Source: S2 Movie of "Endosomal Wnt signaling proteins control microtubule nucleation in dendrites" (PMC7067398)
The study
The authors work on sensory neurons (ddaE, class I dendritic arborization neurons) in the body wall of living third-instar Drosophila larvae. They reduce candidate proteins, including Wnt signaling proteins, by RNAi or mutation and examine the microtubules in the dendrites.

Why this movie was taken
It is an example from the microtubule polarity assay in uninjured neurons. The neurons express EB1-GFP, which binds growing microtubule plus ends and appears as moving spots (comets); the direction a comet travels shows which way that microtubule points. Two movies are side by side: left, control (RNAi against Rtnl2, thought to be a pseudogene); right, RNAi against Axin, a Wnt pathway scaffold protein. Both show the dorsal comb dendrite, with the cell body towards the bottom. The frames are grey with signal dark on a light background. Widefield fluorescence, one frame per second, 300 frames; printed clock 0 to 299 s. Scale bar 10 µm.

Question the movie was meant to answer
In which directions do EB1-GFP comets travel along the dendrite in each neuron, and do the two neurons differ?

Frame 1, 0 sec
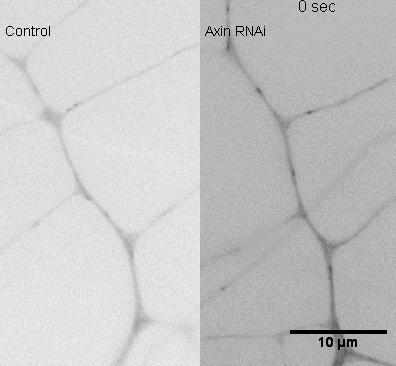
These are two ddaE sensory neurons in living larvae, each showing the main trunk of its comb dendrite, which runs up from the cell body (toward the bottom) and gives off thin side branches at triangular branch points. Microtubules fill these processes as support and as tracks for motors. EB1-GFP binds the GTP-rich cap of a growing plus end and leaves as the lattice behind matures, so each comet marks one microtubule elongating. In other work on mature Drosophila dendrites, most microtubules are minus-end-out, so comets mostly run toward the cell body; nucleation sites at branch points, including γ-tubulin, help maintain this array. Axin, a Wnt scaffold, might help position that machinery. If so, losing it could let more plus ends grow outward.

Both neurons are already growing microtubules. In the control, faint EB1-GFP spots lie along the trunk and in side branches, one just beyond the upper branch point. The Axin RNAi neuron has distinct spots in the trunk and side branches, so polymerization persists with Axin reduced. The paler signal filling the branch points is probably unbound EB1-GFP in their larger volume. The panels differ in contrast, so spot intensities are not comparable, and one frame cannot reveal polarity.

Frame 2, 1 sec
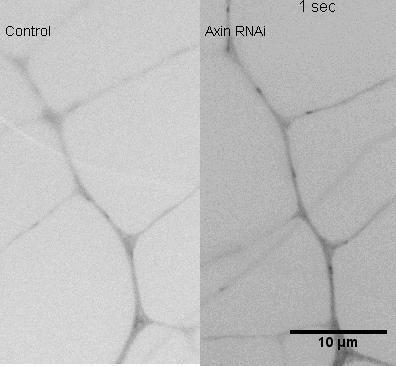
Plus-end growth is too slow to reveal polarity in one second: in other work Drosophila dendritic microtubules grow at roughly 0.1 µm/s, so a comet should advance about a tenth of a micrometre, close to the measurement limit here. In the Axin RNAi neuron, the EB1-GFP spots in the trunk and upper side branch persist almost in place, as expected for caps that keep adding tubulin. Any displacement is tentative: the upper side-branch spot may have edged toward the trunk, and the one in the lower left branch slightly away from it. A spot near the base of the lower right branch is newly distinct, but could be either a new growing end or one entering focus.

In the control, the paired spots beyond the upper branch point fade as that whole region blurs while lower branches sharpen. The living larva has probably shifted its body wall, tilting the dendrite through focus, so this is not evidence that those microtubules stopped growing.

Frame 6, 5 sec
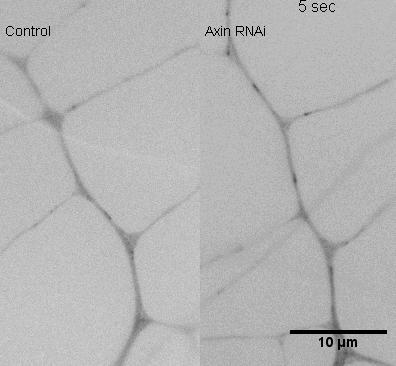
Within the same trunk, the Axin RNAi neuron is extending microtubules of opposite orientation. Above the upper branch point, one EB1-GFP comet moves steadily away from the cell body, marking a plus-end-out microtubule. Below that branch point another moves toward the cell body, as do the two spots farthest up the trunk. The two flanking comets each advance about 0.5–0.6 µm in 4 s (roughly 0.13 µm/s) while the branch point itself stays put, so growth explains the motion better than body-wall drift. The upper right branch comet moves inward. The lower left comet moves away from the trunk, but it lies in a thin, softly focused process that lines up with another on the far side of the trunk and may pass beneath it, so it says little about this dendrite's polarity. Nucleation at the branch point could release growing ends both ways, but no origin is visible.

In the control, the upper dendrite sharpens and a spot reappears beyond its branch point, supporting a focus shift. One trunk comet seems to edge toward the cell body. One outward trunk comet cannot yet show that Axin loss altered polarity.

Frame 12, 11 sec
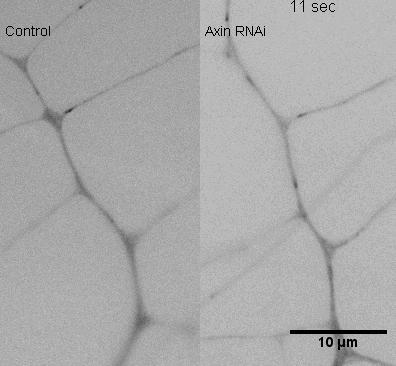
The control neuron now shows a clear direction: in the side branch at the upper branch point, EB1-GFP advances about 0.5 µm toward the trunk in 6 s (roughly 0.08 µm/s) while the branch point stays put. This microtubule is minus-end-out, the usual dendritic orientation. The signal briefly resolves into two spots, so probably two microtubules grow in together. A comet in the topmost side branch also creeps inward. The lower control trunk has blurred, so its earlier comet cannot be followed.

In the Axin RNAi neuron, the outward trunk comet gains another 0.9–1 µm (about 0.16 µm/s), confirming sustained plus-end-out growth. The trunk comet below the branch point, the uppermost comet and the upper right branch comet continue toward the cell body, so polarity in the trunk is mixed. The comet in the thin lower left process keeps moving away from the trunk, but whether that process joins the trunk or passes beneath it is unclear. One spot at the highest branch point fades: its cap may have been lost to catastrophe, or it left focus. Too few control comets are trackable for a comparison.

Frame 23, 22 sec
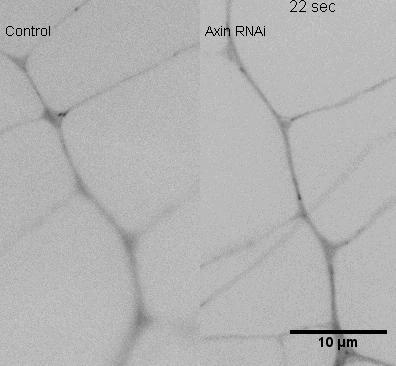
Both neurons keep extending microtubules with the polarity already set, and this interval strengthens the outward growth in the Axin RNAi trunk. Its plus-end-out comet gains about 1.3 µm in 11 s (roughly 0.12 µm/s) and nears the highest branch point, while the comet below advances about 1.3 µm toward the cell body. The upper right branch comet reaches its junction with the trunk and fades, through cap loss or focus. Of the two processes at lower left, the dim one that joins the middle branch point carries a comet creeping toward the trunk, while the comet in the straight one runs away from it to the edge of view.

In the control, the paired EB1-GFP spots grow inward to the mouth of the upper branch point, covering about 0.8 µm, a little slower than before; the topmost side-branch comet also creeps inward. In other work, kinesin-2, APC and EB1 steer such plus ends toward the cell body at junctions; no turn is visible yet. The whole control dendrite briefly blurs, then regains the same spots, supporting body-wall movement. No outward control comet is evident, but few are trackable.

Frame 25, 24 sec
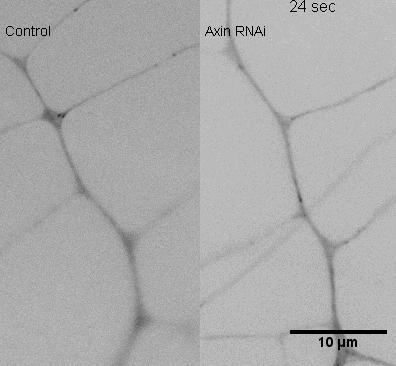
Both neurons keep the growth directions already established, and two seconds is only enough to extend those tracks. In the Axin RNAi trunk, the plus-end-out comet advances about 0.3 µm farther from the cell body while the one below the upper branch point advances about 0.3 µm toward it. Both rates, roughly 0.13 µm/s, match the previous interval, so neither oppositely oriented microtubule has paused or lost its cap.

In the control, the paired EB1-GFP spots sit almost still at the mouth of the upper branch point. Their caps persist, so these ends have not undergone catastrophe; they may be slowing as they enter the junction, but two seconds cannot separate slowing from measurement error, and there is still no turn toward the cell body. Farther out along the same branch, one spot sharpens and a fainter one appears nearer the trunk. Both probably reflect refocusing, since the whole branch sharpens too, and neither yet shows a direction.

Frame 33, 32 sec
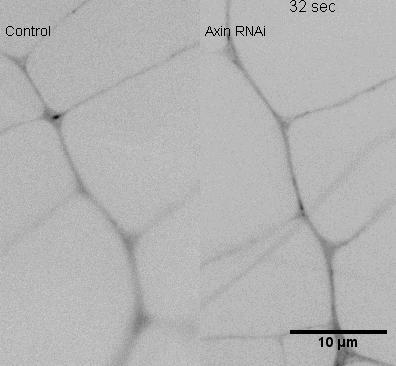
In the control, the two microtubules growing in from the side branch push past its mouth into the upper branch point. Their EB1-GFP caps advance about 0.55 µm in 8 s (roughly 0.07 µm/s, slower than in the branch) and merge into one compact, stronger spot. Probably both plus ends are converging as they enter the junction, which supports the earlier hint of slowing. They have not yet turned toward the cell body. The topmost side-branch comet also keeps growing inward. The sharpened spot farther along the branch barely moves and then fades, so it gives no secure direction.

In the Axin RNAi trunk, opposite polarities persist. The comet below the upper branch point gains about 0.8 µm toward the cell body, nearly reaching the next junction, while the plus-end-out comet grows about 0.7 µm outward into the edge of the highest branch point and becomes less distinct there. Beyond that junction the uppermost comet comes clearly into view at the position its inward track predicts. It is therefore probably the same minus-end-out microtubule, now meeting the outward one at this branch point.

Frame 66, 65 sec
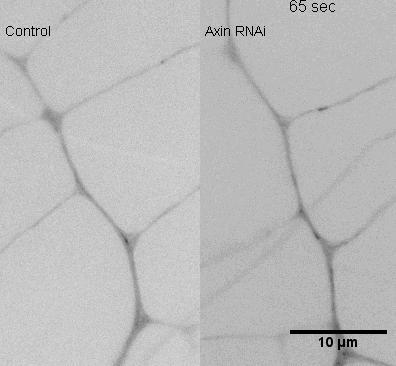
In the control, the converged microtubules cross the upper branch point slowly and at least one turns toward the cell body. Their shared EB1-GFP spot advances at about 0.04 µm/s and shifts to the proximal side of the junction by about 51 s, then dims. From about 61 s a compact spot reappears at the trunk's exit and edges down it, in line with the earlier track. It is probably the same plus end, although a new one starting there cannot be excluded. That fits a proximal turn, possibly guided by kinesin-2 and APC. Other control comets also run inward: one in the same side branch, the topmost-branch comet, and one in the lower trunk gaining about 2.4 µm toward the cell body. No outward comet is evident.

In the Axin RNAi trunk, the inward microtubule slows to about 0.04 µm/s at the middle junction for some 8 s, then grows through it at roughly 0.12 µm/s, although a brief blur weakens that continuity. The uppermost comet passes the highest branch point and probably enters the trunk below it, still heading inward. The upper right branch comet, which appears near 59 s, edges inward. The outward comet is lost around the highest branch point as focus varies, so its fate is unknown.

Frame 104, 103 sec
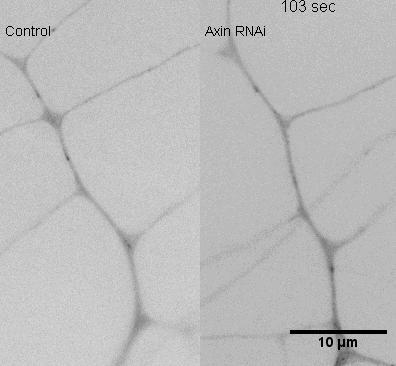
The control microtubule that turned out of the upper branch point now grows freely toward the cell body. Its EB1-GFP spot runs about 3 µm down the trunk by 103 s (roughly 0.08 µm/s), about twice its speed inside the junction. A second trunk comet approaches the same junction from above, and the side-branch comets also creep inward. The lower trunk comet barely advances at its branch point, probably stalled there.

In the Axin RNAi neuron, the inward trunk microtubule grows through the next junction, covering about 4 µm (0.1 µm/s), while the upper right branch comet reaches the trunk and disappears. A comet in the lower left branch, dim and out of focus, also grows inward and reaches the middle junction by about 95 s. The uppermost comet, having passed the highest branch point, now runs inward in the trunk segment that earlier held the outward one, so this stretch supports growth both ways. No new outward comet is clear in either neuron; the difference still rests on few Axin RNAi tracks.

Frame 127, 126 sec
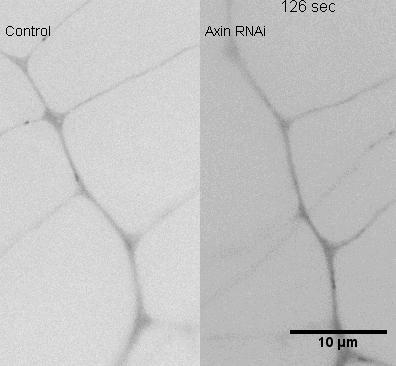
Both neurons mainly extend minus-end-out microtubules over this interval. In the control, the microtubule that turned out of the upper branch point gains another 2.1 µm toward the cell body (about 0.09 µm/s), so its cap persists well beyond the junction. The comet behind it fades at about 115 s, roughly 1 µm short of that branch point, while the thin trunk there is still sharp, so it probably lost its cap. The topmost side-branch comet keeps growing inward, and a new spot in the opposite side branch edges toward the trunk. The lower comet, stalled at its branch point, dims as that region softens, so its fate is open.

In the Axin RNAi neuron, the two trunk comets gain about 1.8–1.9 µm toward the cell body (0.08 µm/s) before the upper one is lost to blur. A comet in the lowest side branch also runs inward, nearing the trunk. Inward growth clearly persists with Axin reduced, and the mixed-polarity evidence still rests on the earlier outward comet.

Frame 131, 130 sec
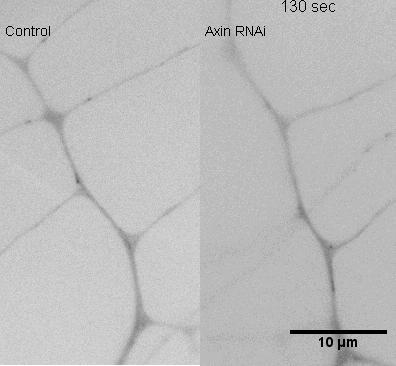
Plus ends keep growing toward the cell body in both neurons, but the control's trunk microtubule slows as it meets another junction. Its EB1-GFP spot, the one that turned out of the upper branch point, advances about 0.4 µm, nearly all in the first two to three seconds, then holds just above the next branch point. The cap stays distinct, so this is probably a pause rather than catastrophe, like the slow crossing upstream. In the side branch opposite, a comet gains about 0.2–0.3 µm toward the trunk. Near the trunk in the main upper side branch, a spot becomes distinct and then stays put; as focus also shifts, it could be a new growing end or one coming into view.

In the Axin RNAi neuron, the lower trunk comet gains about 0.3–0.4 µm toward the cell body (0.08 µm/s). Two comets in the thin middle process run toward the trunk by about 0.5 µm each, but that process lines up across the trunk in softer focus with one on the far side and may pass beneath it. Spots appearing higher in the trunk and at the lower junction have no clear direction. No outward comet is evident in either neuron.

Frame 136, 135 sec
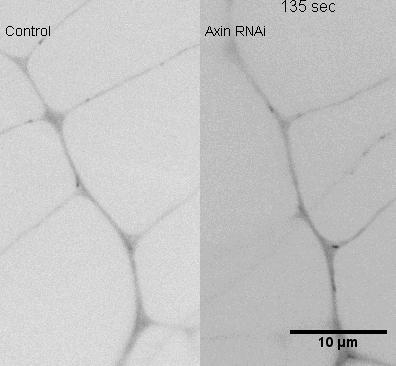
A second plus-end-out microtubule now shows itself in the Axin RNAi neuron. The spot at the lower junction, whose direction was unclear at 130 s, grows steadily about 0.5 µm (0.1 µm/s) from the trunk side into the mouth of the side branch, away from the cell body. Its EB1-GFP cap strengthens and lengthens along the branch. It may have been nucleated at this branch point or have grown in from the trunk; its origin is not visible. The higher trunk spot resolves as an inward comet (about 0.09 µm/s), and a faint comet appears in the upper right branch close to the trunk. The two comets in the thin middle process keep their direction. The lower trunk comet barely moves, so it has probably paused.

In the control, the trunk microtubule creeps another 0.3–0.4 µm toward the next junction, so growth there is slowed rather than arrested. The topmost and opposite side-branch comets also advance inward by 0.2–0.3 µm. No outward control comet is evident, which strengthens the contrast, though tracks remain few.

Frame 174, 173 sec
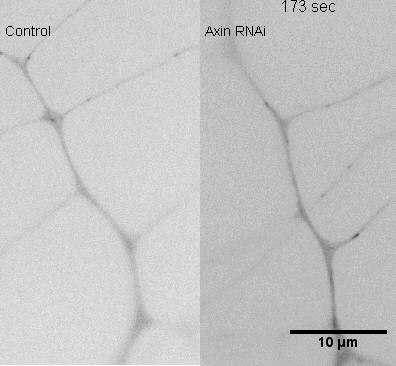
A side-branch plus end now turns away from the cell body in the Axin RNAi neuron. A comet that had been growing inward along the upper right branch skirts the distal edge of the upper branch point at about 147–156 s, enters the trunk on the far side and grows about 2 µm outward by 173 s (0.1 µm/s). In the same seconds the inward trunk comet crosses that junction and continues toward the cell body, so the two EB1-GFP caps pass each other. The outward end arrived from the branch, so misrouting explains it better than local nucleation. That would fit weaker steering: in other work, Axin helps place Apc2, part of the steering machinery, at ddaE branch points (PMC5940173). The plus-end-out microtubule in the lower side branch gains another 2.6 µm (0.07 µm/s), and the lower trunk comet resumes, gaining over 3 µm, so its pause was brief.

In the control, the trunk comet creeps through its junction and reaches the next segment by about 166 s before dimming. A comet just below the topmost junction grows about 0.5 µm toward the cell body, then blurs. The topmost and opposite side-branch comets grow about 2 µm inward (0.05–0.07 µm/s), the latter entering the upper branch point. No clear outward control comet appears.

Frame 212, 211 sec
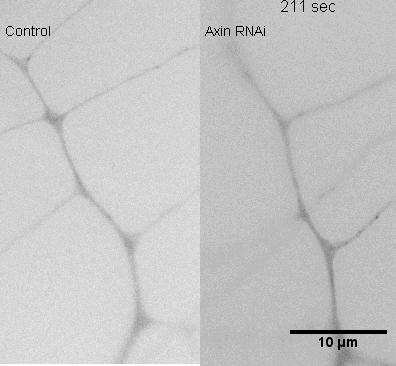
The two plus-end-out microtubules in the Axin RNAi neuron keep growing, so outward polymerization there lasts rather than being a brief excursion. The trunk comet that turned distally at the upper branch point runs about 3 µm farther from the cell body by 205 s (0.09 µm/s) and meets another comet growing inward from the highest branch point. The one in the lower side branch gains 2.8 µm outward in 38 s (0.07 µm/s) with its EB1-GFP cap intact. Meanwhile, a new comet in the upper right branch grows about 3 µm inward. The inward comet below the upper branch point dims about 2 µm past it, where a faint spot then stays nearly still, so it has probably paused. Polarity is therefore mixed, and Axin loss has probably not impaired elongation itself.

In the control, a dim trunk comet beyond the middle junction, probably the one that crossed it, continues about 2 µm toward the cell body (0.05 µm/s). The outer comet in the main upper side branch creeps about 0.7 µm inward before it is lost near 192 s, and one briefly approaches the trunk in a lower left branch. The topmost comet enters its junction and fades. The upper branch-point comet crosses slowly (0.04 µm/s), survives a blur and then fades by about 195 s in good focus, probably through cap loss. A later spot at the topmost junction has no clear direction. No outward control comet is evident.

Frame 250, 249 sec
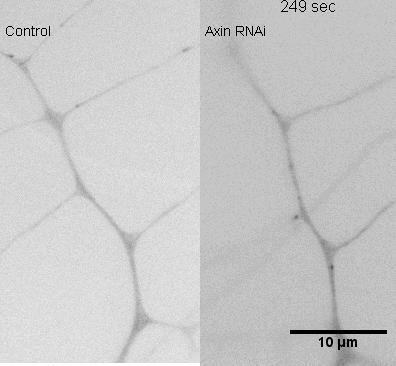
The Axin RNAi neuron again routes a side-branch plus end away from the cell body. The comet growing inward along the upper right branch enters the upper branch point and, instead of turning toward the cell body, continues into the trunk on the far side, covering about 2.2 µm between 217 and 249 s (0.07 µm/s). This repeats the distal turn seen at the same junction near 150 s, which strengthens the case for reduced proximal steering there. Below this junction the stationary trunk comet resumes at about 228 s and runs about 2 µm inward (0.1 µm/s), and another comet keeps growing inward in the trunk segment above. The lower side-branch comet grows outward out of view near 244 s. A comet in the middle junction's left branch grows about 2.5 µm toward the trunk; the one in the lowest trunk has no clear direction.

In the control, a topmost-branch comet grows about 1 µm inward. A blur interrupts tracking in the upper side branch, so its two spots at 249 s cannot be securely linked to earlier comets. No outward control comet is evident.

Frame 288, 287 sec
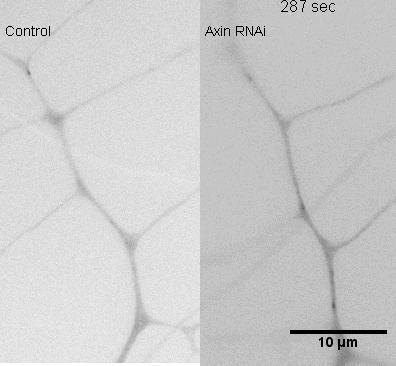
The control neuron shows a side-branch microtubule being routed toward the cell body. The topmost-branch EB1-GFP comet passes through its junction and turns into the trunk on the proximal side, covering about 2.5 µm by 287 s (0.07 µm/s). In the main upper side branch, another comet crawls until about 268 s, then runs inward at roughly 0.1 µm/s into the upper branch point; its exit is not yet visible. The proximal turn fits junction steering by kinesin-2 and APC, and contrasts with the two Axin RNAi comets that turned outward.

In the Axin RNAi trunk, the second of those outward comets is lost soon after the junction. Another plus end then grows outward in the outer lower right branch, about 0.8 µm between 264 and 281 s (0.05 µm/s), before leaving view. Inward growth stays robust: the comet below the upper branch point gains about 4.5 µm, the lowest one, previously directionless, about 4 µm toward the cell body (0.10–0.12 µm/s), and a new one near the highest branch point about 1.5 µm from 274 s. The comet in the middle junction's left branch enters the junction and disappears. Axin loss therefore mixes polarity here rather than reversing it.

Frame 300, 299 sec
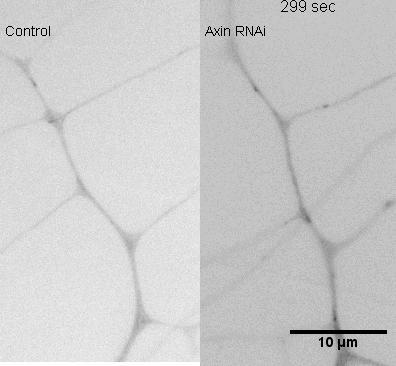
Both neurons end the movie extending mostly minus-end-out microtubules. In the control, the microtubule that turned out of the topmost junction gains about 1.3 µm toward the cell body in 12 s (0.11 µm/s), so its cap survives the turn and it grows normally in the trunk. The signal in the upper branch point persists without a clear exit, so that microtubule's routing stays unknown.

In the Axin RNAi trunk, one comet grows about 1.2 µm into the middle junction and another about 1.4 µm farther down. A comet entering view in the lower right branch moves about 0.9 µm toward the trunk, along the stretch where one grew outward shortly before. The comet above the upper branch point also gains about 1.3 µm inward. Newly distinct side-branch spots have no secure direction.

Across the movie, Axin RNAi shows repeated outward growth amid robust inward growth, whereas the control shows no clear outward comet. In this pair, reduced Axin goes with mixed polarity. Two side-branch ends were seen to turn outward, so misrouting contributes; altered nucleation may add to it.

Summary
Each dendrite is filled with microtubules that keep adding tubulin at their plus ends. EB1-GFP marks these growing ends, and branch points determine which way ends arriving from side branches continue. In the control, every clearly trackable comet ran toward the cell body, so those microtubules were minus-end-out. Two microtubules entered the upper branch point from a side branch (11–32 s), slowed, and at least one probably turned down the trunk by about 65 s, then ran past the next junction by about 166 s. Another turned proximally at the topmost junction by 287 s.

In the Axin RNAi neuron, inward growth stayed common, but plus ends also grew outward: in the trunk (0 to about 36 s) and in the lower right branch (130–244 s and again 264–281 s). Two comets arriving from the upper right branch turned away from the cell body at the upper branch point, at about 150 s and again at 217–249 s. Growth was mostly 0.05–0.15 µm/s in both neurons, so elongation seemed intact. Body-wall movement repeatedly blurred the dendrites, leaving some fates unknown.

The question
Control comets travelled toward the cell body, with no clear outward comet. Axin RNAi comets travelled mostly inward, but several went outward, so the two neurons differ: uniform polarity among trackable control microtubules versus mixed polarity with reduced Axin. The outward trunk comet shows this between 0 and 32 s, while the comet below it moves inward. The lower right branch comet shows it again by 173 s, as does the trunk comet that turned outward near 150 s and ran on to at least 205 s. Control inward growth is seen at 11–32, 65–126 and 287–299 s.

The movie answers clearly for this pair but only partly for Axin's general role: it shows one neuron per genotype, few tracks and focus gaps. A thin process crossing the Axin RNAi trunk in softer focus was not counted, because it may not join this dendrite. Misrouting is seen directly; altered nucleation is not excluded.

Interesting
1. Two side-branch plus ends turned distally at the same Axin RNAi junction (about 150 s and 217–249 s), whereas control turns were proximal. In other work, steering keeps such ends from turning outward, and Axin helps place Apc2 at ddaE branch points (PMC5940173). Confidence is high for the turns and low for the mechanism. Score many turns and image Apc2 and kinesin-2 with and without Axin.

2. At about 130 s a plus end appeared inside the Axin RNAi lower junction, with no comet seen entering, and grew outward along the side branch for nearly two minutes. This could be local nucleation, rescue or an end arriving out of focus. Axin is reported to concentrate γ-tubulin at branch points (PMC11703082), so nucleation there may be misplaced or residual. Confidence in the source is low. Image γ-tubulin with EB1 at higher speed, and count starts at and away from junctions.

3. Control plus ends slowed to about 0.04 µm/s inside the upper branch point, in two separate crossings (32–51 s and 160–190 s). One probably then grew at about 0.08–0.1 µm/s beyond it; the other faded there. Crowding, curved paths or steering forces could slow them. Confidence is moderate, because focus varied and identity through the exit is inferred. Measure speed against position in many junctions by fast volumetric imaging, with and without kinesin-2.

